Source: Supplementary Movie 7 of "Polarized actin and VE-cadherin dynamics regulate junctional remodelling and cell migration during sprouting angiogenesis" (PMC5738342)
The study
The authors examine how the junction protein VE-cadherin, the actin cytoskeleton and VEGF signalling relate to endothelial cell shape and movement, using cultured human umbilical vein endothelial cells (HUVECs), sprouting assays and rodent retinas.

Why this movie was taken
It compares two confluent HUVEC cultures, both given VEGF (50 ng/ml in the paper). Left panel ("Adeno-VEcad-EGFP + VEGF"): cells transduced with a high titre of adenovirus carrying VE-cadherin-EGFP, which causes overexpression within hours. Right panel ("Adeno-EGFP + VEGF"): control cells transduced with adenovirus carrying EGFP alone. Both are phase-contrast time-lapse recordings started after VEGF was added; the grey levels show cell outlines and texture, and no fluorescence is displayed. A clock (hh:mm) in each panel runs from 00:00 to 24:00. No scale bar is visible in the first and last frames, and the final frame is darkened. The paper describes the video as verbally annotated.

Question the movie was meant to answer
Does raising the amount of VE-cadherin alter how endothelial cells behave under VEGF, in shape and in movement, compared with EGFP controls?

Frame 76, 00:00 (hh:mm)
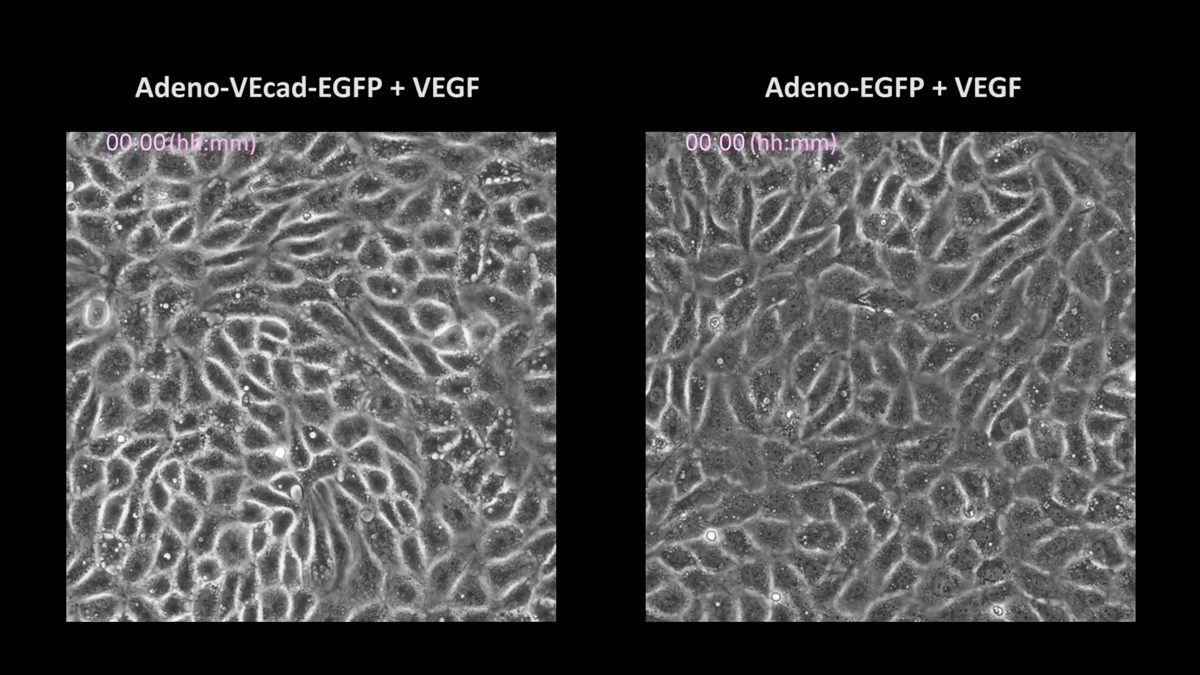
Human umbilical vein endothelial cells form a single-layered sheet, as they do when lining a vessel, and each cell must hold its neighbours while still being able to move past them. VE-cadherin does the holding: its extracellular domains bind VE-cadherin on the adjacent cell, while catenins couple its tail to actin. From other work, VEGF acting through VEGFR2 loosens and remodels these junctions and drives actin-based protrusion, so that cells elongate and migrate within an intact layer. The experiment asks whether excess VE-cadherin blocks that response, with EGFP alone controlling for virus and reporter.

Both sheets start confluent and similarly mixed in shape: cells are typically about 1.5 times longer than wide in either culture and are equally weakly aligned, so neither is uniformly cobblestone and neither has a lead in elongation. The VE-cadherin cells have brighter phase halos at their borders, suggesting thicker, steeper edges; the control cells look flatter. That could be an early effect of overexpression, but density or focus could also explain it. In the VE-cadherin sheet, some stretched cells fan out from a common point, probably marking local tension. A single frame cannot show movement, so what matters is how each sheet changes from its own starting shape.

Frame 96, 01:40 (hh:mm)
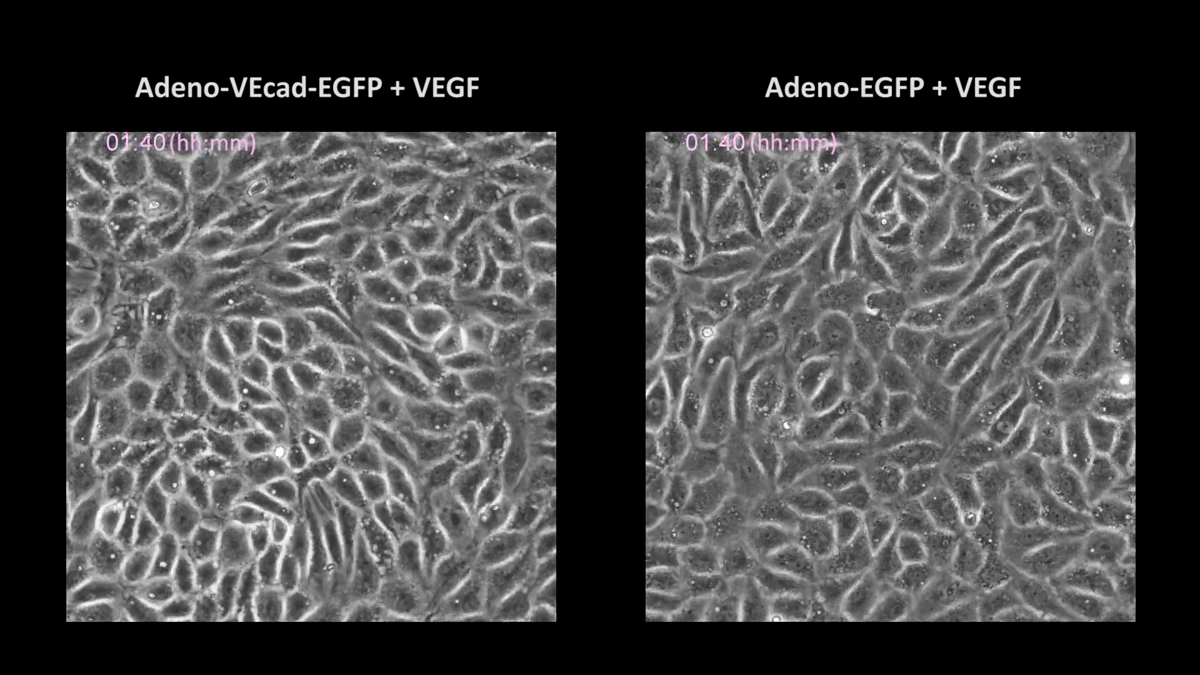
Both endothelial sheets are remodelling while staying essentially confluent, so cells must be adjusting their contacts without generally letting go of their neighbours. In the EGFP controls, shapes change gradually across the interval: a broad, flat cell left of centre narrows as an adjacent cell takes on a long, smooth outline, and several cells toward the upper part of the sheet become more spindle-like. This probably combines actin-driven protrusion with VE-cadherin turnover at shared borders, although without a no-VEGF culture the movie cannot assign it to VEGF.

The VE-cadherin cells are not frozen. Their borders and local packing shift too, but compact polygonal groups persist, and the stretched fan and the cells around it remain recognisable. The sheets already differ in movement: over this first stretch control cells shift about twice as far as VE-cadherin cells, and points about one cell apart slip past each other about twice as much. Stronger adhesion could be slowing neighbour exchange, since the two sheets began with similar shapes, but excess VE-cadherin clearly has not abolished motion.

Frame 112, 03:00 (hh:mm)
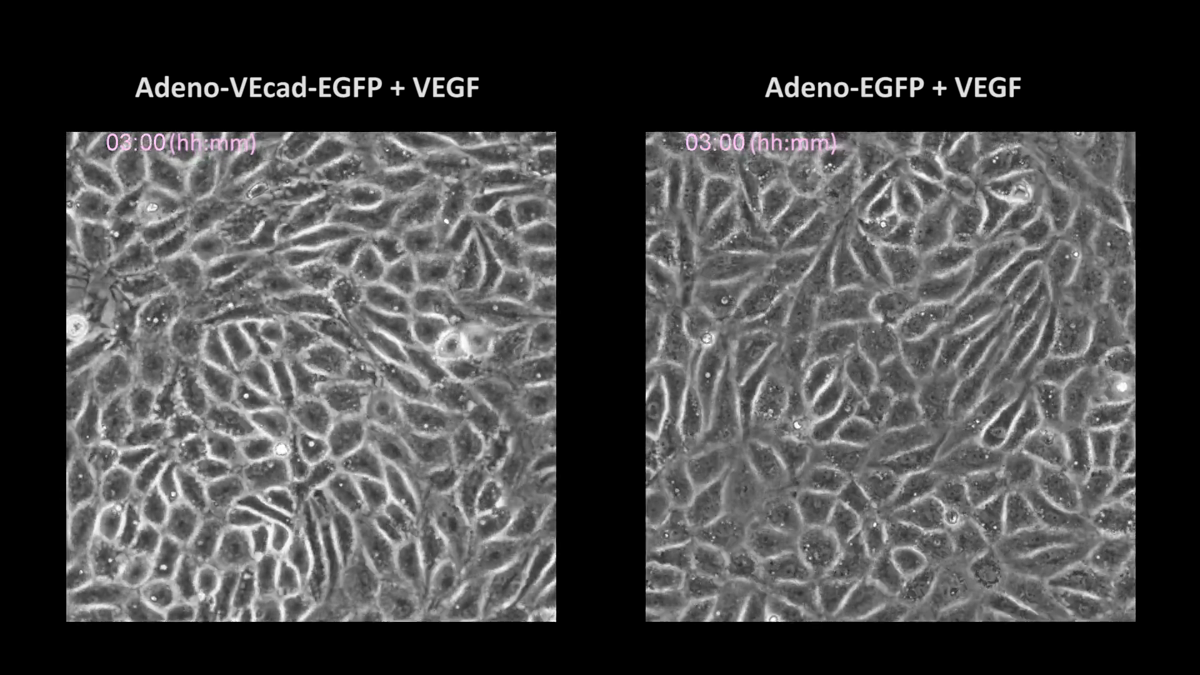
The EGFP control cells are reorganising as neighbouring groups rather than as scattered individuals. In the upper right of the sheet, slender cells draw into a tighter bundle with a shared long axis, while cells fanning from a point near the top stay stretched. Such alignment is what would be expected if junctions pass actomyosin tension from cell to cell as borders slide, though the movie shows neither actin nor force.

The VE-cadherin cells keep many compact polygons and the lower fan, but they also deform: cells beside that fan narrow into parallel strips. At the left edge, where the layer already looked disturbed, a small flat area now appears crossed by dark strands, probably retraction fibres left as cells pulled apart. If so, extra VE-cadherin does not guarantee an intact sheet; strong coupling might even concentrate tension at a weak spot, but local cell loss or damage could equally explain it. Movement stays about half that of the controls, so restraint of motility precedes any clear difference in shape between the sheets.

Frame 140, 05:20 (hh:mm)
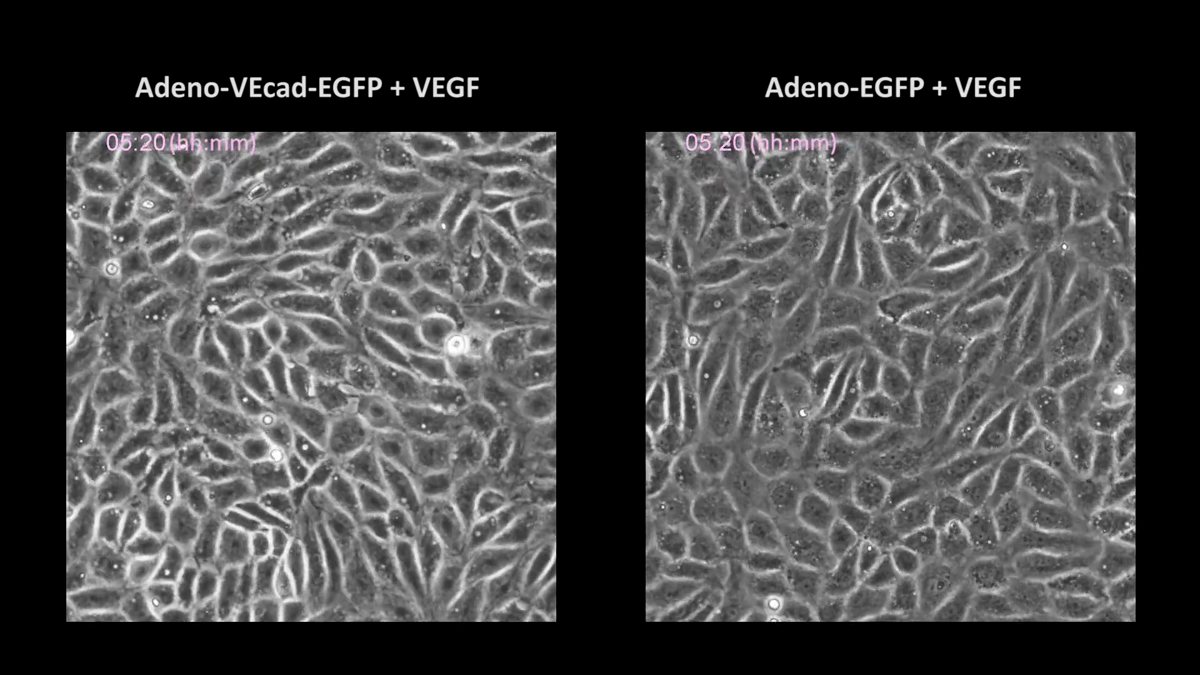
The VE-cadherin sheet opens small gaps and can close them, so its cells still retract and spread despite the overexpression. The strand-crossed area at the left edge is still visible late in the interval, but cells cover most of it by 05:20. Near the centre, one granular cell pulls its edge back from about 03:20, leaving dark strands that are probably retraction fibres, and a flat patch opens beside it. The cell body stays in place, so this is retraction of one cell from its neighbours and not its loss. At right, another cell rounds up between about 03:30 and 05:00, beside a neighbour that stays spread. Away from these sites, the striped group and the adjoining fan keep much the same neighbours for over two hours, consistent with strong coupling that limits exchange.

The EGFP controls rearrange more broadly: the tight bundle of slender cells at upper right loosens into wider, less parallel cells, while narrow cells become more prominent near the centre. Elongation there is thus reversible and local. Control cells move about twice as far as VE-cadherin cells over the interval, and they look more fluid.

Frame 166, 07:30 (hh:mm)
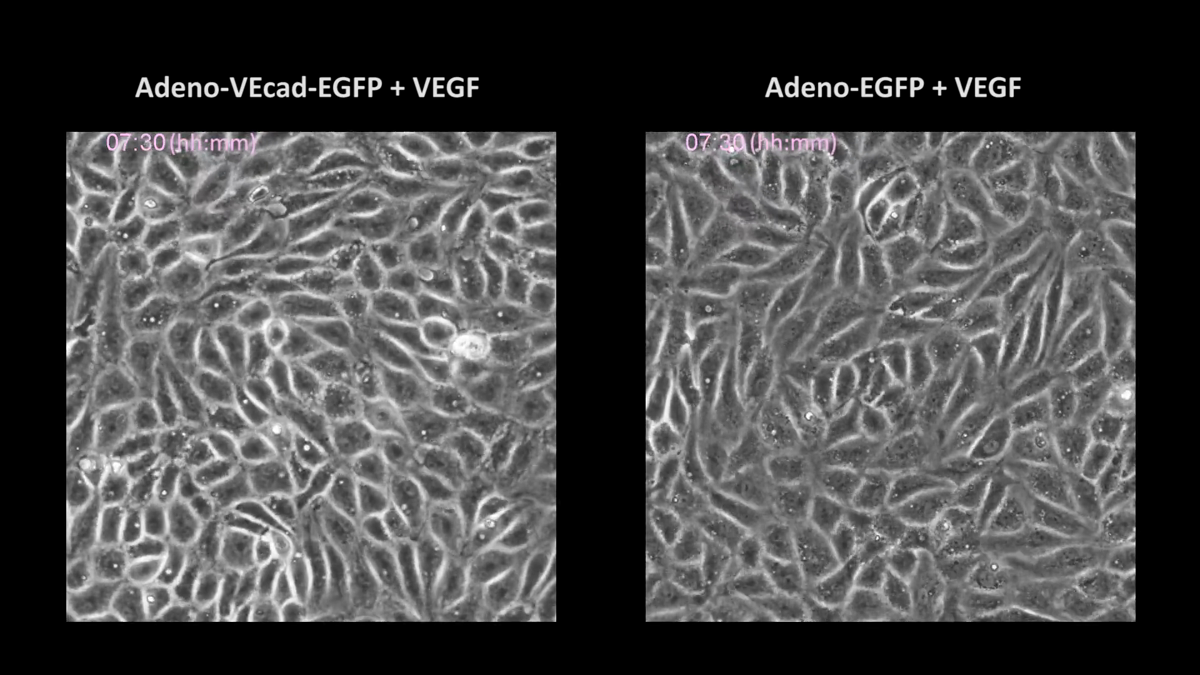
The granular cell near the centre of the VE-cadherin sheet spreads again and closes the patch it had exposed. The patch is still crossed by strands at 05:40, holds a clear rounded body by about 06:00, and is covered by 06:40 to 07:00, with the same granular cell filling its old outline. Excess VE-cadherin therefore still allows a cell to respread and regain contact; the clear body is probably a bleb. At right, the neighbour of the rounded cell rounds up too, from about 06:00, and the two sit together as a bright pair. Motion is otherwise mostly local: the palisade of narrow cells near the centre, the striped stack and the lower fan stay recognisable. At upper left, one cell has drawn out a long, thin tail by 07:30, so strong adhesion does not prevent elongation.

The EGFP controls turn over their arrangement more, moving nearly three times as far. The fan near the top shortens and breaks up, the broad granular cell left of centre gives way to narrower ones, and slender cells at upper right converge into a bundle again, suggesting that alignment forms and dissolves repeatedly. A dark-edged pocket near the centre narrows but is still there at 07:30.

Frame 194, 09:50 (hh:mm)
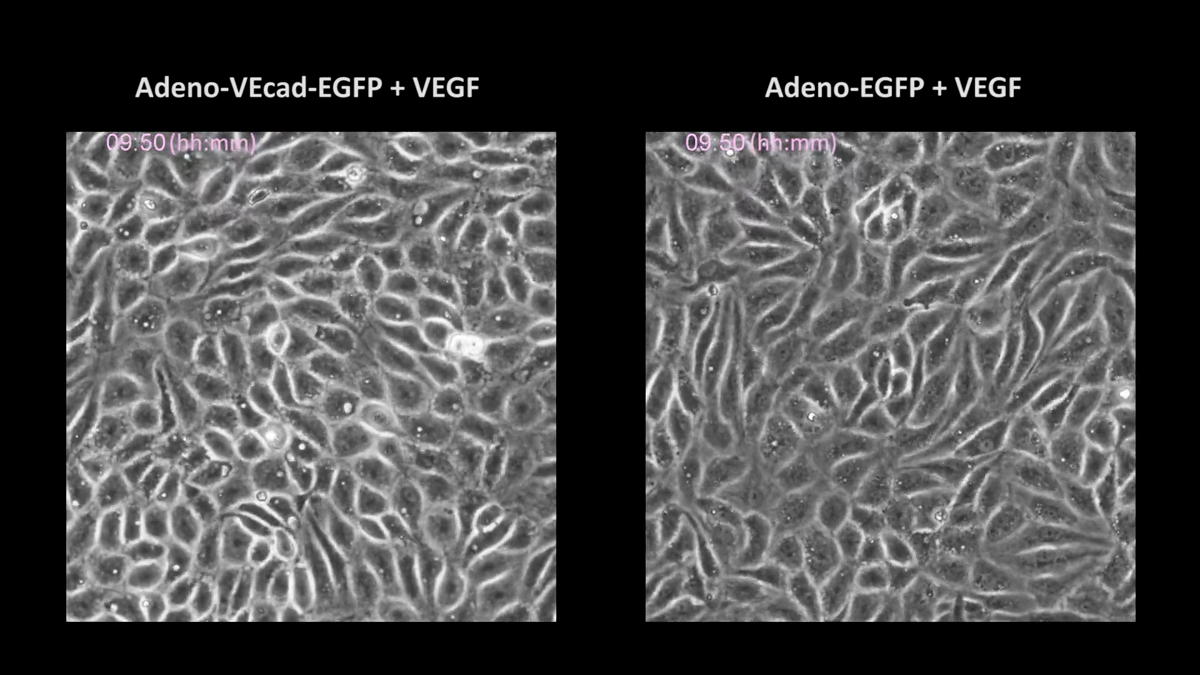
The two sheets are now beginning to diverge in shape. In the EGFP controls, elongation and local alignment keep rising, whereas in the VE-cadherin sheet they have levelled off after a small early rise. Near the centre of the VE-cadherin sheet, some palisade cells widen into ovals beside the same neighbours while others stay narrow. The thin tail at upper left is gone by about 08:10, so that elongation was only transient. In other endothelial cultures, a high junctional level of VE-cadherin blocks the small actin-driven lamellipodia that form at junctions and renew them (PMC7815704), which is probably the restraint here. The effect is incomplete: cells along the upper part remain stretched, and the striped stack and lower fan persist.

The controls elongate in several places. Long, slender cells line up at the left, a curved stream forms at upper right, and new fans converge at upper left and lower right, consistent with cells sliding along remodelling junctions and pulling on one another. Not everything turns over, since a compact cluster near the top stays put. Because the sheets started alike in shape and change differently, starting packing explains the contrast less well, although density cannot be excluded.

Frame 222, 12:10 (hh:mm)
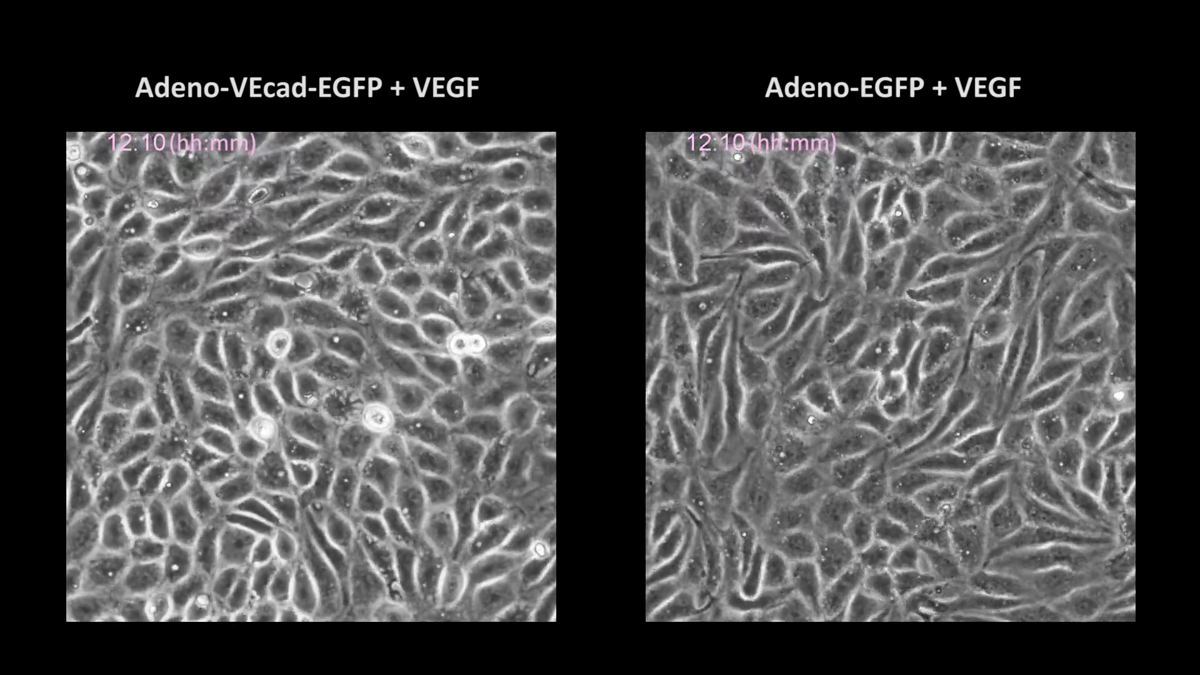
The VE-cadherin sheet is holding its packing while individual cells show stress without leaving it. At lower left, a granular, blebbing cell smooths out around one large, clear rounded body at about 11:00 to 11:30; the body is gone by 11:40 and the cell still fills the same place at 12:10, so this was probably a big bleb formed and resorbed. Near the centre, the granular cell that had retracted early in the recording becomes spiky again by about 11:30, pulling its edge back among the same neighbours. Several bright, rounded cells barely shift, one of them, beside the spiky cell, rounding up only in this interval. Division could round them, but persistence for over two hours fits mitosis poorly, so stress or incomplete extrusion is likelier. Around them, most polygons keep their neighbours, as expected if adhesion limits exchange.

The EGFP controls keep restructuring and move about twice as far: the curved stream at upper right gives way to cells converging on a new point higher up, the upper-left fan sharpens around a thin, hooked strand, and a bent, slender cell appears at lower left. The compact top cluster still resists. Viral load or protein overload could cause the stress, so it need not reflect adhesion.

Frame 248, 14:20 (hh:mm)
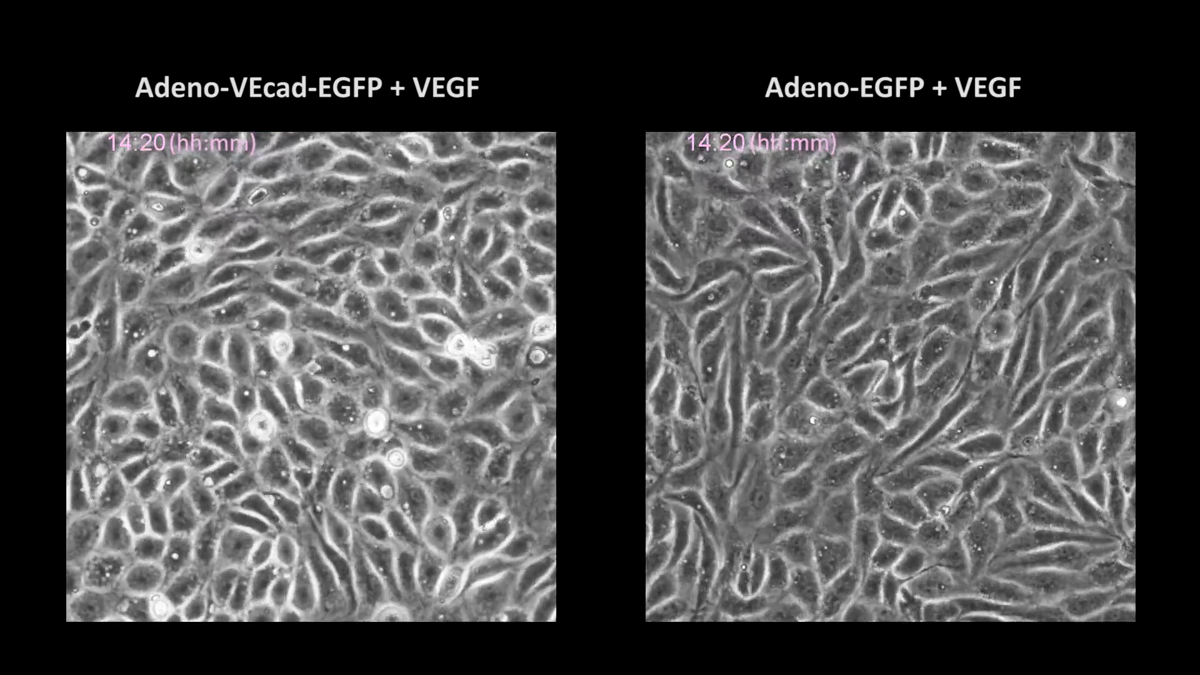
A cell in the VE-cadherin sheet can retract and respread in place. The spiky central cell shrinks further to about 12:40, with a clear bleb at its edge, but by 13:00 it is spread again, and its granular body fills the same spot among the same neighbours at 14:20. It is stressed but not lost. Bright, rounded cells become clearly more numerous in this interval, while the controls have none. The bright pair at right becomes irregular and blebbed around 14:00 to 14:20; its members were two neighbouring cells that rounded up separately hours earlier, so they are not daughters of one division, and dying or detaching cells are likelier. An upper-left cell rounds up from about 13:50; that one could be entering mitosis or detaching. Around these sites, the striped stack and lower fan still keep much the same neighbours, so the disturbance stays local.

The EGFP controls continue to realign collectively, though they now move only about 1.4 times as far as the VE-cadherin cells, slowing as alignment grows. The straight, hooked strand at upper left gives way to a wavy band of cells, the bent cell at lower left folds into a compact loop, and slender cells form more continuous streams through the centre and right. The compact top cluster persists, so fluidity remains uneven.

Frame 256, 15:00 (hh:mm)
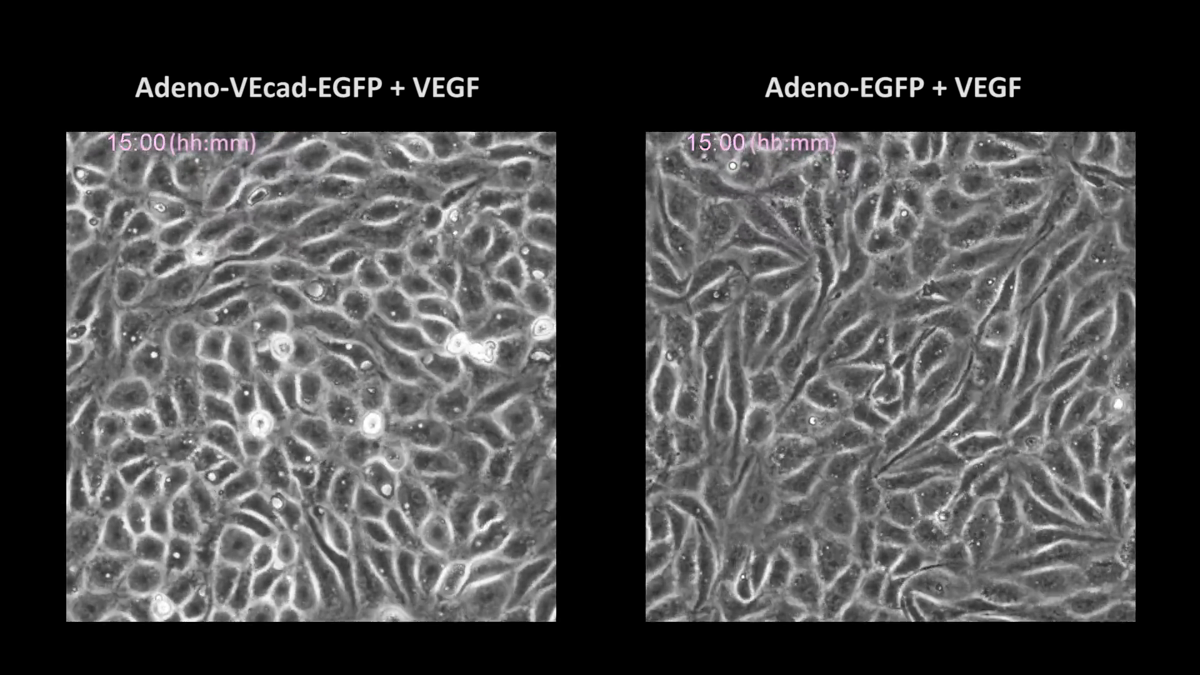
The VE-cadherin cells keep their neighbours over these 40 minutes, while change is concentrated around individual unhealthy or detaching cells. The upper-left rounded cell loses a little of its halo without dividing, so it seems still tethered to the sheet; mitosis is less likely but not excluded. A smooth, clear body swells beside a mid-sheet cell between 14:30 and 14:40 and persists, probably a large bleb or an extruded remnant. Below and to the right of centre, a rounded cell dims by 15:00 but keeps a faint oval outline with no gap beneath it, so it has probably flattened back toward the layer. The central polygons barely exchange places, and the lower fan remains.

The EGFP controls again reshape more collectively. The wavy band at upper left straightens and loses definition, while the neighbouring fan keeps its convergence point. Slender streams persist through the centre, as does the compact top cluster, so realignment is gradual and local over this short interval.

